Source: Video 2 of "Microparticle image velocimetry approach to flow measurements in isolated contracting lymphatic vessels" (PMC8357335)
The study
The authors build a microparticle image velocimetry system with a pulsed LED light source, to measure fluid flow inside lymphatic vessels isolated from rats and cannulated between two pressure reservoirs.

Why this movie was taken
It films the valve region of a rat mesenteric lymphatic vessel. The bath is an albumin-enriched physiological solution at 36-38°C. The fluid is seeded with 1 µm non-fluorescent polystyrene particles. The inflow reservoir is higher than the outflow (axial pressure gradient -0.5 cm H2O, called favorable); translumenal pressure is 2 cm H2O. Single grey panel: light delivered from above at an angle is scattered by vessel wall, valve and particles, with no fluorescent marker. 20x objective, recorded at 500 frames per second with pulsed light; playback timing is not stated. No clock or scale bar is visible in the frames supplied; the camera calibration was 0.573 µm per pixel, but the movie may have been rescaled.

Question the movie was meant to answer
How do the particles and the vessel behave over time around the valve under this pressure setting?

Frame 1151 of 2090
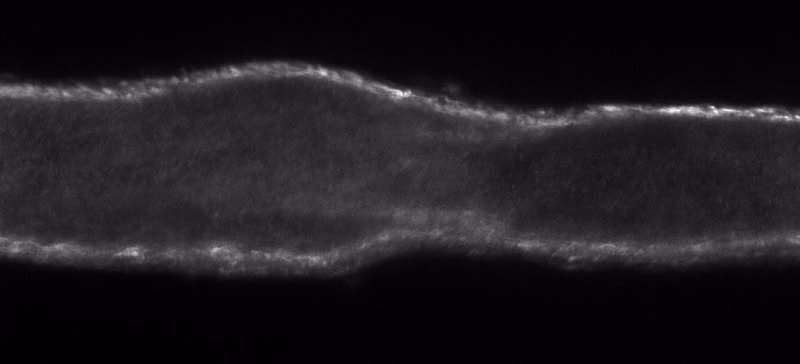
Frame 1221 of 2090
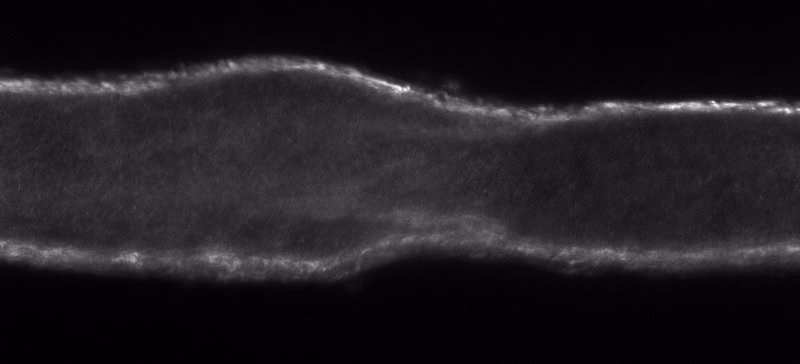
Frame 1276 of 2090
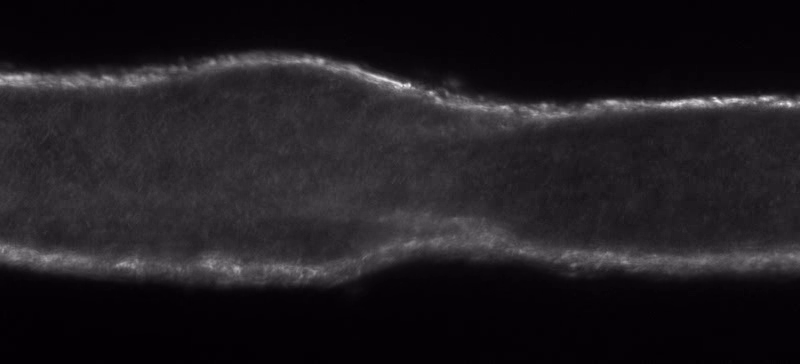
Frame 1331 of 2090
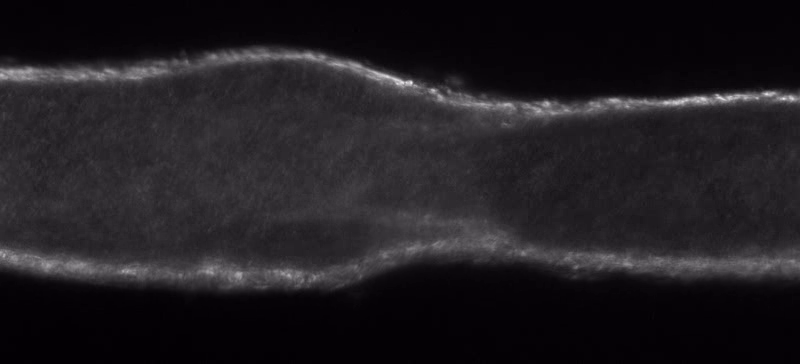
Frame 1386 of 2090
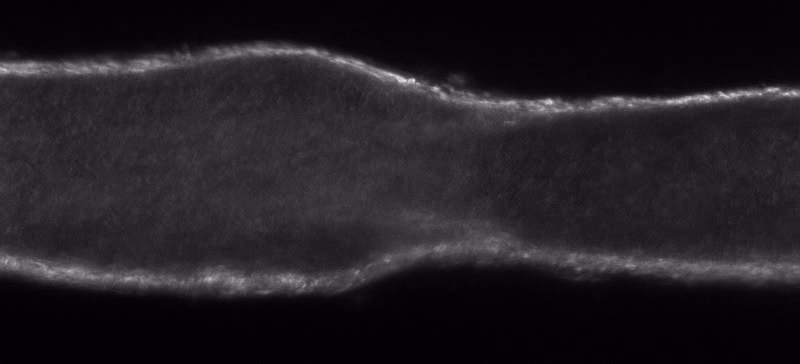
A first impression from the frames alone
Flow peaks when the tube is nearly refilled, suggesting suction from later-relaxing vessel downstream. Forward particle speed reaches about seven times resting at about frames 1345-1440. By then the tube near the valve is almost back to resting width, while the outer sinus is still widening at its full rate. The constriction phase reached only about three times resting. The visible sinus needs only a small part of this flow, and outer-sinus particles also move forward, so the fluid is not supplied from the outflow side. Reservoir heights are fixed. Suction during relaxation is known in isolated rat mesenteric lymphatics (PMC5608746). The inference added here is spatial: the upstream tube acts mainly as a conduit while later-relaxing vessel beyond the sinus draws the fluid, perhaps with another closed valve further downstream.

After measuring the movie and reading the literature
Relaxing lymph vessel draws fluid through its valve
In two of two filmed beats of what appears to be the same isolated rat lymph vessel, fluid rushed forward through the open valve as the wall relaxed, and at the peak about 80-90% of it passed on to vessel out of view, which is probably refilling and drawing it in.

A collecting lymphatic beats like a chain of small hearts. One might expect fastest flow when the wall squeezes. In two of two filmed beats of what appears to be one valve, flow is instead fastest while the wall relaxes. What drives it was not measured: there is no pressure record and no view downstream.

Seen. In SD002 the tube centreline moves at 2.3-2.7 px/frame at rest, 6.8 in early constriction, briefly reverses and stops with the valve shut, then reaches 17.2 during relaxation, frames 1359-1507. By frame 1400 the straight tube has regained about 84% of its stroke and the outer sinus 55-60%. SD003, with the gradient reversed and resting flow near zero, repeats the surge. In both, inflow minus outflow follows visible wall motion (r=0.95-0.99). At peak the visible vessel keeps 10-15% of inflow, its tube segment 2-3%, and 80-92% leaves downstream. The observation is confirmed.

Inferred. SD003 rules out the helping reservoir gradient as the cause. An upstream push is disfavoured, weakly, because no measured width exceeds late rest during the surge, while the same method detects overshoot at contraction onset. The best reading is suction by relaxing vessel beyond the frame. In SD002 the outgoing volume would refill roughly one or two lymphangions, and a pressure fall of about 1.25 cmH2O would suffice.

Against the finding's own addition. It proposed that this downstream vessel relaxes later. Outflow trails sinus filling by 84 frames in SD002 but by only 13 in SD003, where through-flow does not confuse the measure. Within the sinus, relaxation does not progress toward the downstream edge. Downstream vessel relaxing in step with the sinus explains SD003 as well or better. I put later relaxation at 30%. A further closed valve is plausible, because in SD003 the visible valve looks open at rest with almost no flow, but it is not shown.

Known already. The source paper reports, in another recording, that most forward flow occurs during distension and depends on neighbouring lymphangions; of this video it says only that flow stops as the vessel contracts. Its Fig. 11 shows no comparable surge, so this is not a general rule. PMC5608746 measured relaxation suction and its upstream transmission, and modelled the matching flow peaks. What is left as new is a direct flow measurement, in one vessel, that the visible tube acts mostly as a conduit during filling. A wider view with paired micropipettes would settle the timing.

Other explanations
1. Suction from downstream vessel relaxing in step with the visible sinus. FOR: lag only 13 frames in SD003, the cleaner case because through-flow at rest is near zero; no downstream progression within the sinus in SD002; PMC5608746 describes near-synchronous lymphangions and slower filling behind an upstream resistance. AGAINST: 84-frame lag in SD002. About 55%; it keeps suction and removes 'later-relaxing'.
2. Upstream lymphangion contracting and pushing. FOR: upstream vessel unseen. AGAINST: no distension above rest; surge locked to local relaxation in 2 of 2 beats. Residual tone weakens this. About 10%.
3. Static gradient plus reopening of a narrowed vessel. AGAINST: overshoot to 5-6x rest; surge persists with gradient reversed. Under 3%.
4. Refilling of the visible vessel only. AGAINST: takes 10-15% of inflow at peak. Excluded as main cause.
5. Tracking artefact. AGAINST: flow-wall balance r=0.95-0.99 in 2 of 2 movies. FOR a modest bias: tube flow exceeds outer flow by more than the wall motion around the SD003 peak (26,000 against 17,000 px3/frame at frame 1550). Under 2% as the cause.
6. Reservoir oscillation. AGAINST: steady before and after; repeats. Under 3%.

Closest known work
Nearest: PMC5608746 (opened). Same: measured suction pressure in isolated rat mesenteric lymphatics during relaxation; modelled intermediate valves carry a second flow peak from suction filling; suction is transmitted upstream through a non-contracting vessel; in a split vessel the modelled inlet flow peaks again when the downstream vessel expands. Different: there flow was only modelled; here flow is measured across a valve with its volume balance. That measurement is all that is left as new.
PMC8357335 (source, opened): distension-phase flow dominance under an adverse gradient; no suction, no spatial account.
PMC10692214 (opened in part): 1D three-lymphangion model; passages describe a systolic impulse and a dip on relaxation, not this surge.
PMC4932526 (opened in part): Doppler OCT of lymph flow and vessel area; passages read report no relaxation surge.
PMC12148206 (abstract opening only): contraction-wave direction and pumping.

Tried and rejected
A relaxation wave running steadily downstream: rejected within the view, since the tube relaxes before the sinus in 2 of 2 beats but the sinus itself shows no further progression to its downstream edge in SD002 and none consistent in SD003. Neck tracking: ridge lost between about frames 1180 and 1650. Outer-sinus fits near frame 900 are a glitch, excluded from the SD002 balance. SD001 as a negative control: no stable particle shift. Absolute flow: pixel scale and frame rate of the posted file are unverified, so ratios and px units are used. Wall thickness is assumed (8 or 14 px).

